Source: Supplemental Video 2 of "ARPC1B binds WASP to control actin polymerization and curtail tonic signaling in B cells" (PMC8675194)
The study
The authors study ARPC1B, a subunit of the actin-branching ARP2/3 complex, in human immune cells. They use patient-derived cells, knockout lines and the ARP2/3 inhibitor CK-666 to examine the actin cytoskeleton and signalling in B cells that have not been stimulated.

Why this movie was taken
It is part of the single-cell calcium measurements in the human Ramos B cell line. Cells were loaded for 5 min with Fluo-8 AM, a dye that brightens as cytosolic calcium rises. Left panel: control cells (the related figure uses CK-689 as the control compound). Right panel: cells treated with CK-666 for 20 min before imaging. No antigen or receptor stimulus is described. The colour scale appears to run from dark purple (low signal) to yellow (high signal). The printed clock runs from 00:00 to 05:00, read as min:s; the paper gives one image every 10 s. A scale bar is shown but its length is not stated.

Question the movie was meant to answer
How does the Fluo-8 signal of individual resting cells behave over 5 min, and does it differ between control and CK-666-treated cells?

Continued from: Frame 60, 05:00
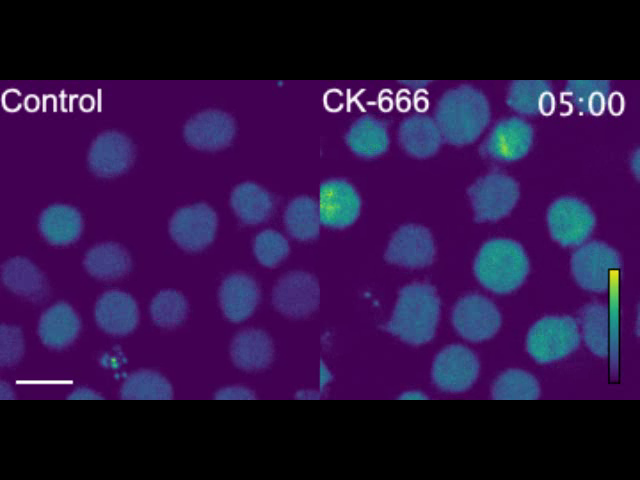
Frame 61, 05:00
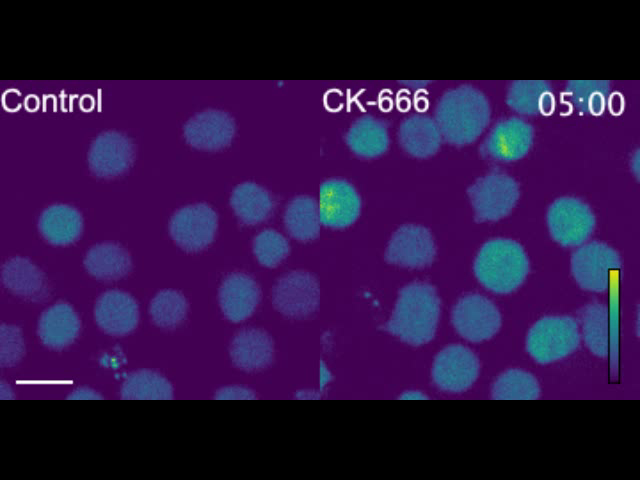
The cells show no new calcium activity here: the clock is still at 05:00, and both groups keep the same Fluo-8 pattern. The upper bridged cell retains its band, the left-edge cell its raised level, and the controls their low to moderate levels. Because this is the same time point held on screen, the steadiness cannot be read as sustained release, calcium entry or quiescence. The recording simply ends with some CK-666-treated cells raised and others recovered, so it does not show when, or whether, the cycling would stop.

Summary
Resting Ramos B cells hold cytosolic calcium low with pumps, while IP3-driven ER release and calcium entry can raise it. In resting mouse B cells, CK-666 increased receptor mobility and antigen-independent signalling [PMC6591008], so loosened cortical restraint is a likely cause here, although this movie reports only calcium.

CK-666-treated cells began mostly above controls and fired separate, reversible rises from the first minute. Peaks near 00:40, 00:50, 01:40, 02:30 and 03:00 often fell substantially within 10 s, so clearance still worked. Recovered cells refired, sometimes within half a minute, and some rises built slowly before a steep jump. Other treated cells, such as the central round one, stayed raised throughout. One cell saturated much of the Fluo-8 scale at 04:10, the bridged pair surged together at 04:20, and another cell saturated in part at 04:40. Activity continued to 05:00.

Controls also fluctuated, most clearly at 00:10, 01:40, 02:00, 03:00, 04:10 and 04:50, sometimes doubling, but from a lower level and less often. Both fields therefore contain spontaneous activity, stronger with CK-666.

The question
Resting cells' Fluo-8 signal is not constant. Among 13 whole cells in each field, rises of more than 40% averaged about 1.5 per control cell (10 of 13 cells) and 3.6 per treated cell (all 13) in five minutes. The typical treated signal was about 1.7 times the control signal. Treated rises were unsynchronized (01:40, 03:00, 04:10, 05:00).

The movie answers the descriptive question clearly for these two fields, but only partly as a test of ARP2/3. Changes within single cells cannot come from uneven loading, but the baseline difference at 00:00 could. Saturation hides some peaks, and 10 s sampling misses fast events. With purified proteins, CK-666 blocked branching by ARPC1A but not ARPC1B complexes [PMC11316031], so inhibition may be partial or indirect. The companion ARPC1B-knockout movie (Supplemental Video 3) points the same way without the drug: about 1.6 such rises per knockout cell against 0.2 in wild type, although the knockout cells are not brighter overall. More firing is therefore better supported than a higher resting level. Replicate fields are still needed, and the movie does not identify the calcium source.

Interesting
1. Internal patterns are mostly standing ones. One treated cell is brighter on the side away from its touching neighbour in nearly every frame, by about a fifth, and by up to nearly half at 01:40 and 03:00; one angular cell keeps a dim centre, and a round cell keeps a faint band. Organelle or dye layout probably sets these places, with local release or entry deepening some of them. The separate upper-row cell at 04:40–04:50 is the clearer case, because it was even from side to side when quiet. Fast confocal imaging with ER and STIM1 markers plus a calcium-independent dye would test this.

2. Treated cells show both brief spikes and prolonged elevations; the central round cell remains raised while others spike. Release may dominate spikes and store-operated entry the plateaus. In Jurkat T cells, antigen-evoked oscillations draw on both IP3 receptors and CRAC channels [PMC10641176]. I am fairly confident of the patterns, but not of the mechanism. Calcium-free medium, ORAI blockers and PLCγ2 or BTK inhibitors could separate these sources, with a ratiometric sensor to check the plateaus.

3. The bridged pair surges together at 04:20 and in quick succession at 00:40–00:50 and 02:30–02:40, yet fires separately at other times. Theirs is the closest simultaneous match of the 78 treated pairs, but time-shifted traces give as good a best match by chance, so coupling through the process or released ATP remains a guess. Isolated cells, apyrase, cutting the process and faster imaging would help decide.

